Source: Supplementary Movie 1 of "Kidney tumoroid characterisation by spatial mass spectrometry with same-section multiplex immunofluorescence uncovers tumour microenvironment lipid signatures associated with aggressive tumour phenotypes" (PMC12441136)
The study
The authors digest resected human renal cell carcinomas with collagenase, grow the cells as 3D tumoroids in spinner flasks for up to 21 days, and characterise them by histology, multiplex immunofluorescence, mass spectrometry imaging and live imaging.

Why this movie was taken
Freshly digested cells were seeded into a chamber slide to check the digestion before tumoroids were established. The caption gives only the movie number; the separate cells in the frames match the single-cell suspension described in the text, rather than the 21-day tumoroids. The patient case is not stated. Single view: brightfield (grey) overlaid with an antibody to CD45, an immune cell marker (green, Fabfluor-488), and annexin V 647, a marker of apoptotic cells (red). No drug treatment is described. Imaged at 37 °C and 5% CO2. Scale bar 50 µm. Frame interval and duration are not given, and many of the file's frames are repeats.

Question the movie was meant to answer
Which cells in the digested tumour suspension label for CD45 or annexin V, and how do the cells and their labelling behave over time?

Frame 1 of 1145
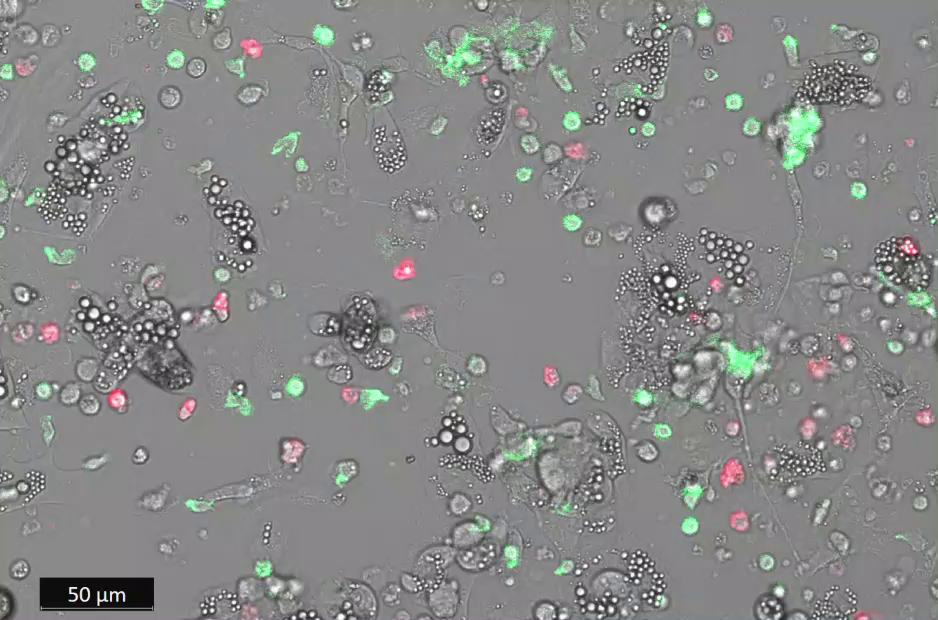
The tumour has been taken apart into its mixed population, and the cells are already settling and spreading on the chamber floor. The largest are packed with refractile droplets, probably neutral lipid. Clear cell renal carcinoma is known to store lipid because loss of VHL keeps HIF signalling on, so these are probably tumour cells, though the subtype is not given here and lipid-loaded macrophages can look similar.

CD45, a phosphatase on the surface of nucleated blood-lineage cells, separates the immune infiltrate from the tumour and stroma. Many CD45-labelled cells are round, about 8 µm across and brightest at the rim, which fits lymphocytes. Others are irregular or elongated, possibly macrophages or migrating lymphocytes, and some strong label lies against cell clumps and droplet-filled cells. Thin, unlabelled cells with long processes may be fibroblasts or spread tumour cells, so some cells have evidently survived collagenase well enough to adhere.

Annexin V binds phosphatidylserine once it is exposed on the outer membrane, as in apoptosis, or reached through a ruptured membrane. It marks scattered, mostly small or shrunken cells, largely separate from the CD45-labelled ones, while most large droplet-filled cells lack it. The movie can now test whether death spreads and whether the immune cells move among their neighbours.

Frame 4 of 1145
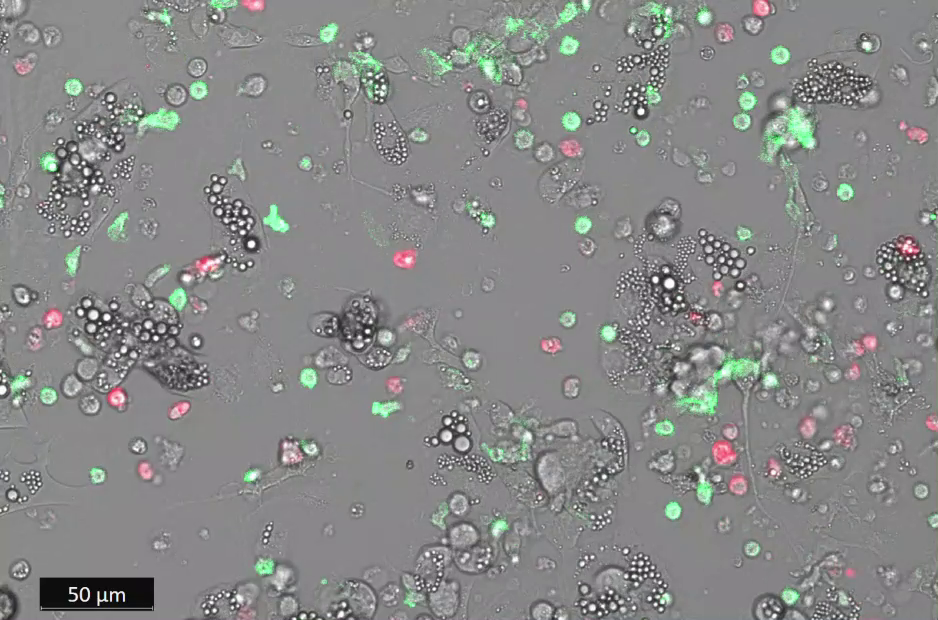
The immune cells are the mobile part of this population, while the lipid-loaded cells stay put. Most droplet clusters keep their place and arrangement, but the irregular CD45-labelled cells have changed shape and position among them, so bulk flow is unlikely to explain it. On the right, CD45 label has thinned over one cell clump and now also lies along the slender process below it; at the lower clump it has extended around the clump's edge. This strengthens the case that the elongated cells are migrating leukocytes, probably crawling by actin-driven protrusion and using other cells' surfaces as tracks. The long gap prevents matching most individuals, and some round cells may simply have been carried.

Death has not visibly spread. Several annexin V-labelled cells persist almost in place, as does the labelled spot on the droplet-filled cell at the right, and most droplet-filled cells remain unlabelled. CD45-labelled cells touching the clumps could be surveying or just adhering; no killing is evident.

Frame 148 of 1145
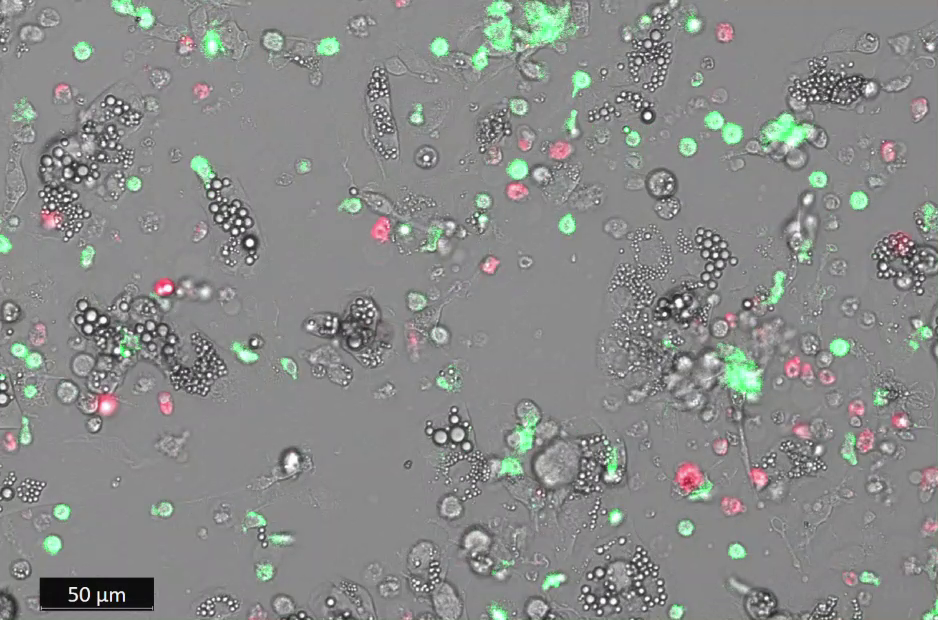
The immune cells are gathering rather than just roaming. At the lower clump, CD45 label spread along the edge has drawn together into a compact, bright mass where the slender process joins. At the top, a patchy band has also become a dense aggregate. Leukocytes converging and sticking together would explain this, as would a spread macrophage contracting; antibody accumulation may add brightness. On the right, CD45 label has left the slender process while the process remains, so that label probably belonged to leukocytes crawling along it.

My earlier note that lipid-loaded cells stay put was too strong: the oval droplet-filled cell near the top centre has stretched into a spindle, suggesting a working cytoskeleton, while another in the clump above the CD45 mass has rounded up without obvious annexin V.

At upper left, a free round cell that already carries annexin V appears below the droplet cluster and then sits at its edge, roughly 15 µm away, so this label is probably a dying cell attaching and not new death of the droplet-filled cell. A CD45-labelled cell abuts the large annexin V-labelled cell at lower right, but that cell was already labelled; scavenging is possible, uptake unproven.

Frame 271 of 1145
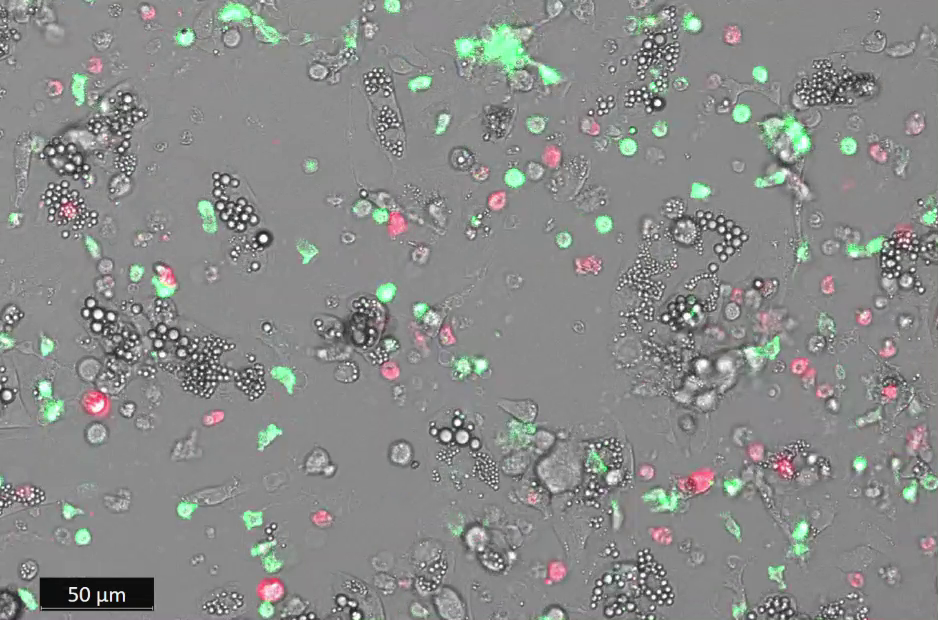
The immune cells are making and breaking contacts rather than steadily gathering, so my earlier "gathering" reading was too strong. The CD45 mass on the lower clump loosens, re-forms briefly and disperses, leaving a small labelled cell at the clump's edge. The top aggregate alternates between patchy and dense, as crawling leukocytes or a spreading and contracting macrophage would. The slender cell below the lower clump lets go at its upper end and shifts away, so it probably migrated rather than simply retracting.

Annexin V labelling grows, from about 31 to 39 labelled objects. Part of this is arrival: an intensely labelled cell appears at the lower edge with a CD45-labelled cell against it. New phosphatidylserine exposure or slow binding could add the rest. Above the left droplet-filled group, CD45-labelled cells repeatedly abut or overlap an annexin V-labelled body. Phosphatidylserine is a known "eat-me" signal, but clearance is unproven because the label persists.

At upper left and lower right, annexin V-labelled bodies are now ringed by droplets. At lower right a free labelled cell first touches the droplets and is then gradually surrounded, which favours engulfment or crawling over a dead cell over sudden death of the droplet-filled cell, though simple overlap remains possible. Most droplet-filled cells still lack label.

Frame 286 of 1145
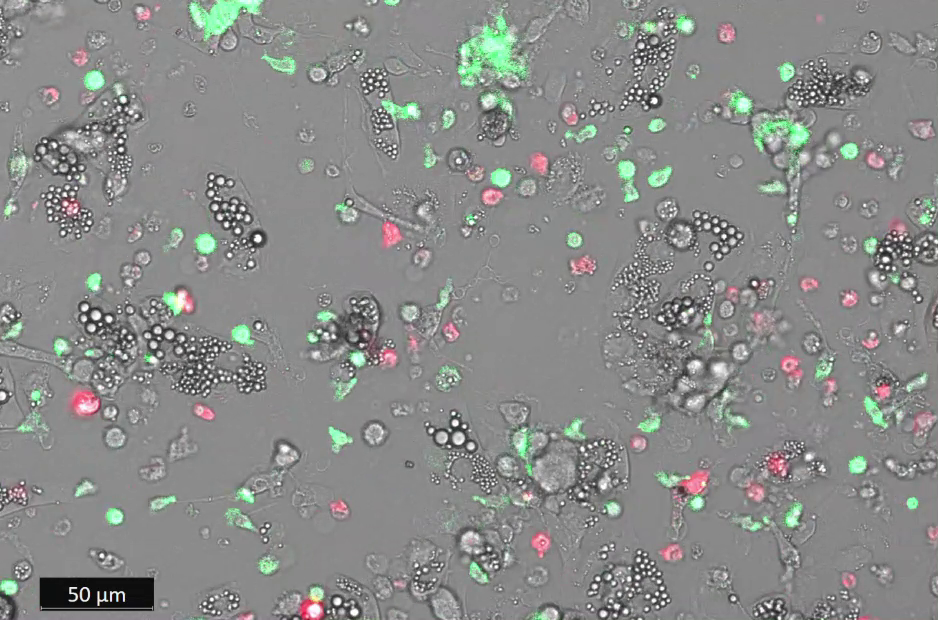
The leukocytes keep crawling and swapping contacts, and two of them may now be moving the dying cells they touch. Above the left droplet-filled group, the annexin V-labelled body has shifted roughly 10 µm down to the droplets with a CD45-labelled cell still attached, now at its side rather than below it. At the lower edge, another such pair appears displaced, with the CD45-labelled cell now above. Free annexin V-labelled cells nearby held position, so towing by a crawling leukocyte is more likely than flow, although the paths were not captured. Binding is supported; engulfment still is not.

CD45 label has returned along the slender process at upper right, so cells probably use it as a track repeatedly. CD45-labelled cells also now surround the dark central droplet clump, which shows no widespread annexin V.

Unlabelled cells are extending too: long processes now appear at far left and beside the central annexin V-labelled cell, fitting fibroblasts or spreading tumour cells. Death has not visibly spread.

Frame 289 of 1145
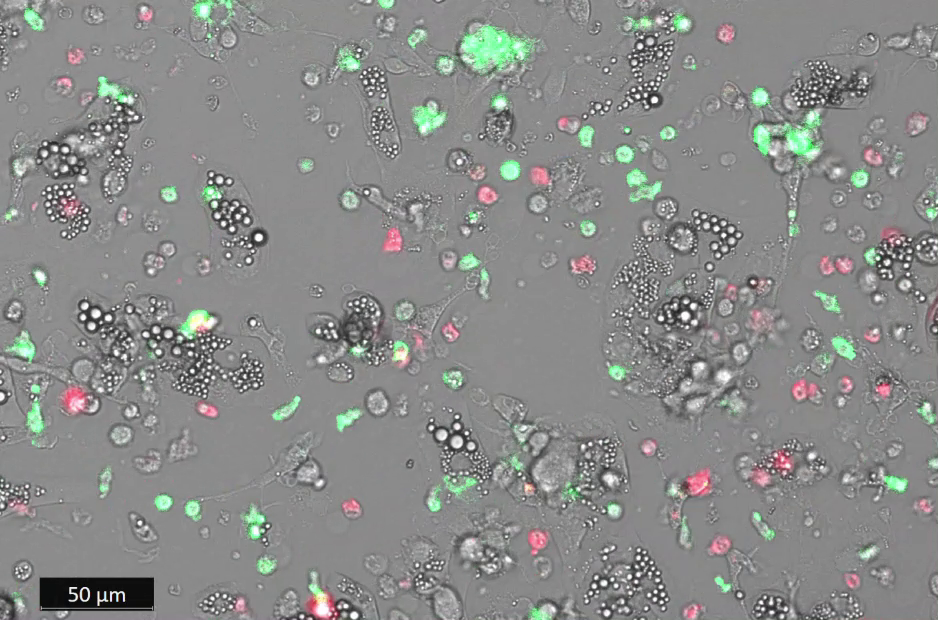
The leukocytes make brief contacts with most cells, while some of their contacts with dying cells last. Most CD45-labelled cells have left the central droplet clump, but one now overlaps the annexin V-labelled cell at its lower right edge. Above the left droplet-filled group, CD45 label has spread over much of the annexin V-labelled body. A phagocyte wrapping around exposed phosphatidylserine would look like this, but so would a cell lying on top. Not every dying cell holds its visitors: at lower right, one largely loses its CD45-labelled neighbours.

The top-left CD45 mass has broken up, while label has become denser on the upper-right clump. Another CD45-labelled cell has reached the left spindle of droplets, which stays free of annexin V. Such shuffling while droplet-filled cells hold position again points to active crawling.

The long process beside the central annexin V-labelled cell has shortened, so that extension was at least partly reversible. Death has not visibly spread.

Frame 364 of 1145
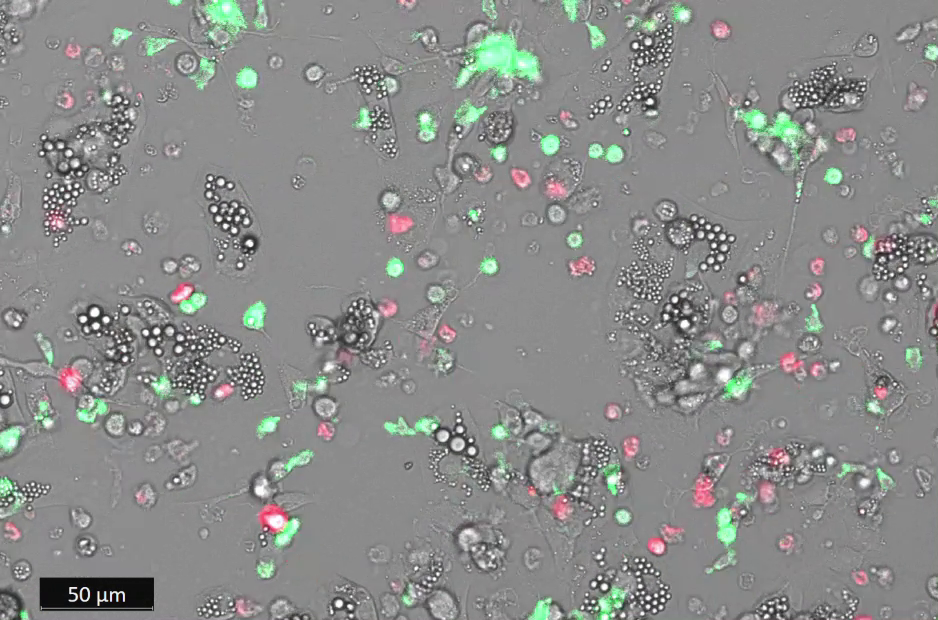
Most leukocyte contacts with dying cells end without visible uptake. Above the left droplet-filled group, CD45 and annexin V labels overlap for most of the interval, then separate: the annexin V-labelled body now lies off the droplets with CD45-labelled cells beside it. That weakens the wrapping idea and favours adhesion or a cell lying on top.

The towing idea gains support: the annexin V-labelled body from the lower edge moves roughly 45 µm up and left, with a CD45-labelled cell within about 1 µm of it in every recorded position. The contact side changes, so the tug would come from different leukocytes or from one crawling around it. An unlabelled cell or local drift could still contribute.

Beside the central droplet clump, the slender process has re-extended, and a round CD45-labelled cell stays near its tip, probably anchored there. Higher up, a rounded unlabelled cell has stretched toward the top CD45 mass, fitting fibroblast or tumour-cell migration.

The left droplet-filled spindle has lost its CD45-labelled visitor and remains free of annexin V, so that contact caused no detectable death. Most droplet-filled cells still lack annexin V.

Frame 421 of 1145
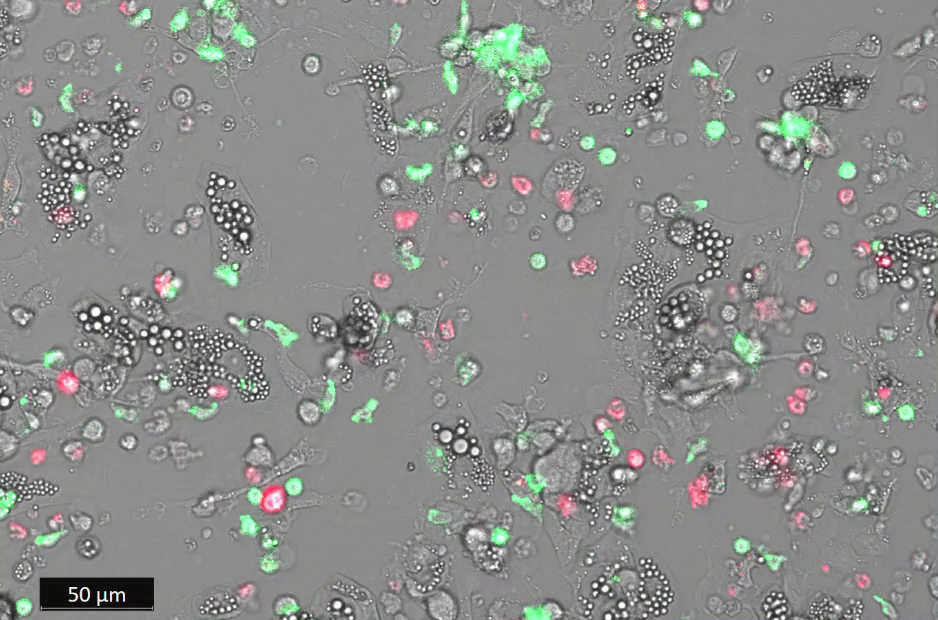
The leukocytes keep renewing their contacts with dying cells. Above the left droplet-filled group, the separation I described was brief: CD45 label overlaps the annexin V-labelled body again, moves to its other side, then returns as the body turns mottled. Partial uptake or fragmentation would both look like this.

The bright annexin V-labelled cell at the lower edge shifts about 15 µm down and right, then returns, while its CD45-labelled neighbours change and a nearby spindle-shaped unlabelled cell re-spreads. That reversal fits tethering to a moving cell better than steady drift, though which cell pulls is unresolved.

The top CD45 mass stretches downward, compacts into many rounded lobes, then loosens with elongated cells at its edge, favouring a leukocyte aggregate over a single macrophage. The CD45-labelled cell I thought anchored to the central process has left its tip. Another overlaps the largest droplets of the left group and leaves without obvious new annexin V there. Death has not visibly spread.

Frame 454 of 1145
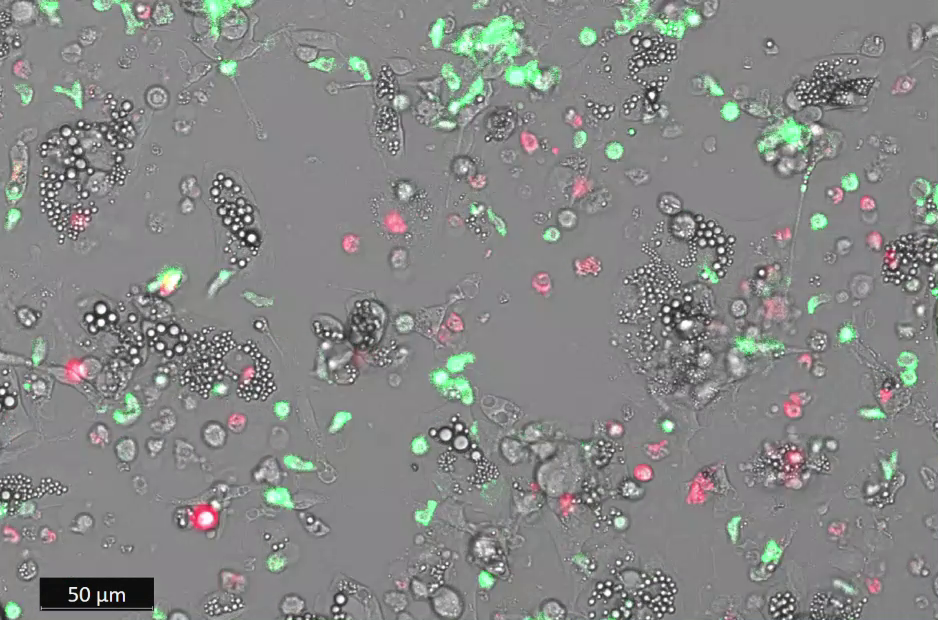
An unlabelled spindle-shaped cell now looks like the better candidate for moving the bright annexin V-labelled cell at the lower edge. The two round CD45-labelled cells flanking it leave, yet it stays against the spindle as that cell extends leftward. A CD45-labelled cell touches it later, but by the end it has moved about 30 µm left, most of it late, with the spindle shortened beside it and no CD45 contact. A contracting fibroblast or tumour cell would pull an adherent corpse this way.

Above the left droplet-filled group, CD45 label covers the annexin V-labelled body, withdraws to leave it compact and bright, then covers it again. Such reversibility argues against completed uptake by a leukocyte and weakens the fragmentation idea. Within that group, a smaller annexin V-labelled body shifts about 15 µm into a ring of droplets, perhaps carried inside or over the cell.

The top CD45 mass compacts, then loosens into separate cells, supporting a leukocyte aggregate. CD45-labelled cells visit and leave the central droplet clump without obvious new annexin V there.

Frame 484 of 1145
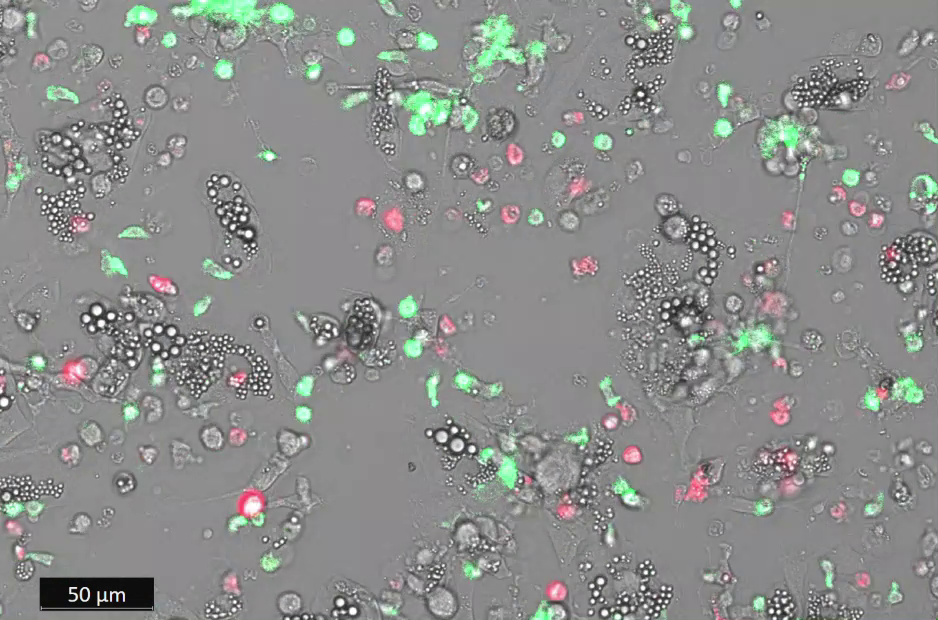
The spindle-pulling explanation for the bright annexin V-labelled cell at the lower edge gains support. That cell reverses course, moving about 20 µm right. Midway it touches an unlabelled elongated cell and no CD45-labelled one; by the end it sits at the tip of a long unlabelled cell, with leukocytes abutting it only then. Contractile fibroblasts or tumour cells could drag it. However, two round annexin V-labelled cells near the centre also shift, with no visible carrier, while nearby ones stay put, so weak attachment and local drift remain possible.

Above the left droplet-filled group, CD45 label leaves the annexin V-labelled body again, which remains, another contact without completed uptake.

The leukocyte aggregates stay dynamic: a large dense mass builds up at the upper left, the top mass stretches into a band beneath it, which draws together beside a droplet spindle, and the trio near the centre compacts, then separates into elongated cells. One intensely annexin V-labelled cell now appears at the bottom, newly labelled or newly arrived; death is not otherwise visibly spreading.

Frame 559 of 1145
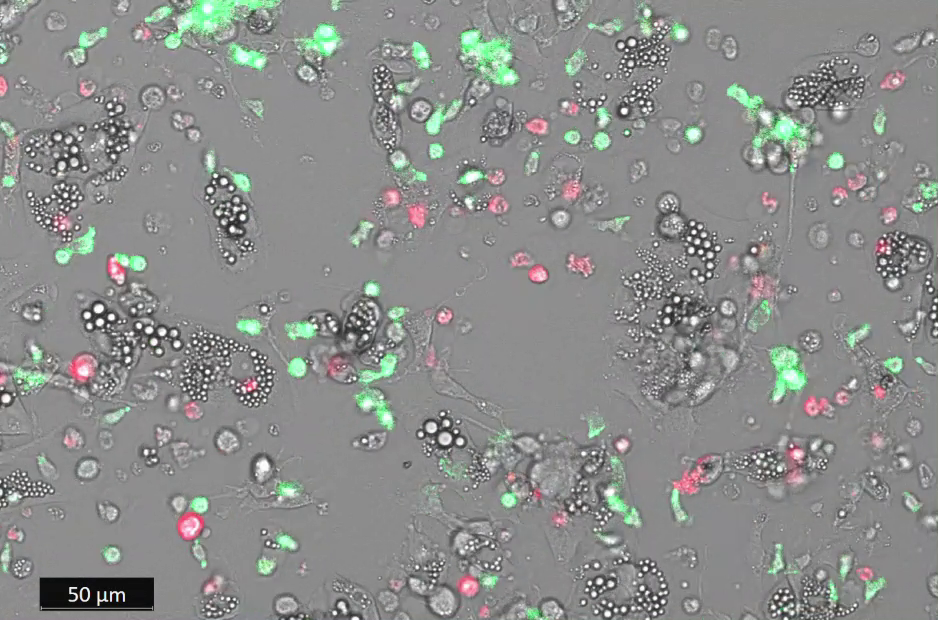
Leukocytes are regrouping around the central droplet clump as annexin V strengthens at its base. Several CD45-labelled cells enter its crevices and then ring it, while a faintly labelled cell beneath becomes distinct. Advancing apoptosis or loss of membrane integrity could explain this, but the cell was already labelled, so the new contacts need not have started its death; a focus change is also possible. The clump itself largely lacks label.

The leukocyte band beside the upper droplet spindle breaks into single elongated cells, while others form a compact mass just off the right-hand clump.

The spindle-pulling account is now too narrow: the bright annexin V-labelled cell at the lower edge reverses again, ending about 25 µm left, away from the spindle cell's body but touching a CD45-labelled cell. The body above the left droplet group also shifts about 20 µm with leukocytes attached. Yet the intensely labelled bottom cell drifts left without a consistent carrier, so weak adhesion or local flow probably contributes. It may have arrived already labelled.

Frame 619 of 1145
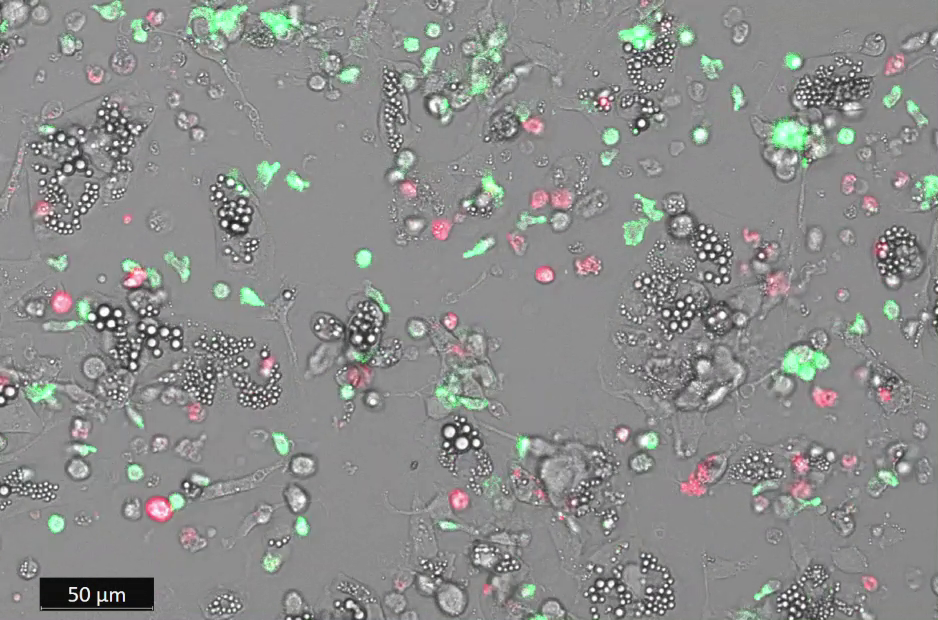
Droplet-filled cells are remodelling their contents, and the annexin V-labelled bodies among the droplets move too. In the left group, the body stays ringed until late, then shifts roughly 12 µm to the edge as the ring opens. At upper left, another body ends up at the cluster's outer edge. This weakens my engulfment reading: expulsion or intracellular movement could explain it, but so could a dead cell lying over or under a living one. The surrounding droplet-filled cells still mostly lack annexin V.

The leukocytes around the central clump have largely dispersed, though the labelled cell at its base keeps some CD45-labelled visitors; the clump itself has not obviously followed it into death. The upper-left and top leukocyte masses thin out as well, so the larger aggregates are reversible too. Above the left group, CD45 label covers the annexin V-labelled body, then recedes, again without clearance.

The bright annexin V-labelled cell at the lower edge moves left, right, then left again, ending with a leukocyte between it and a newly extended unlabelled spindle, so the carrier remains unresolved.

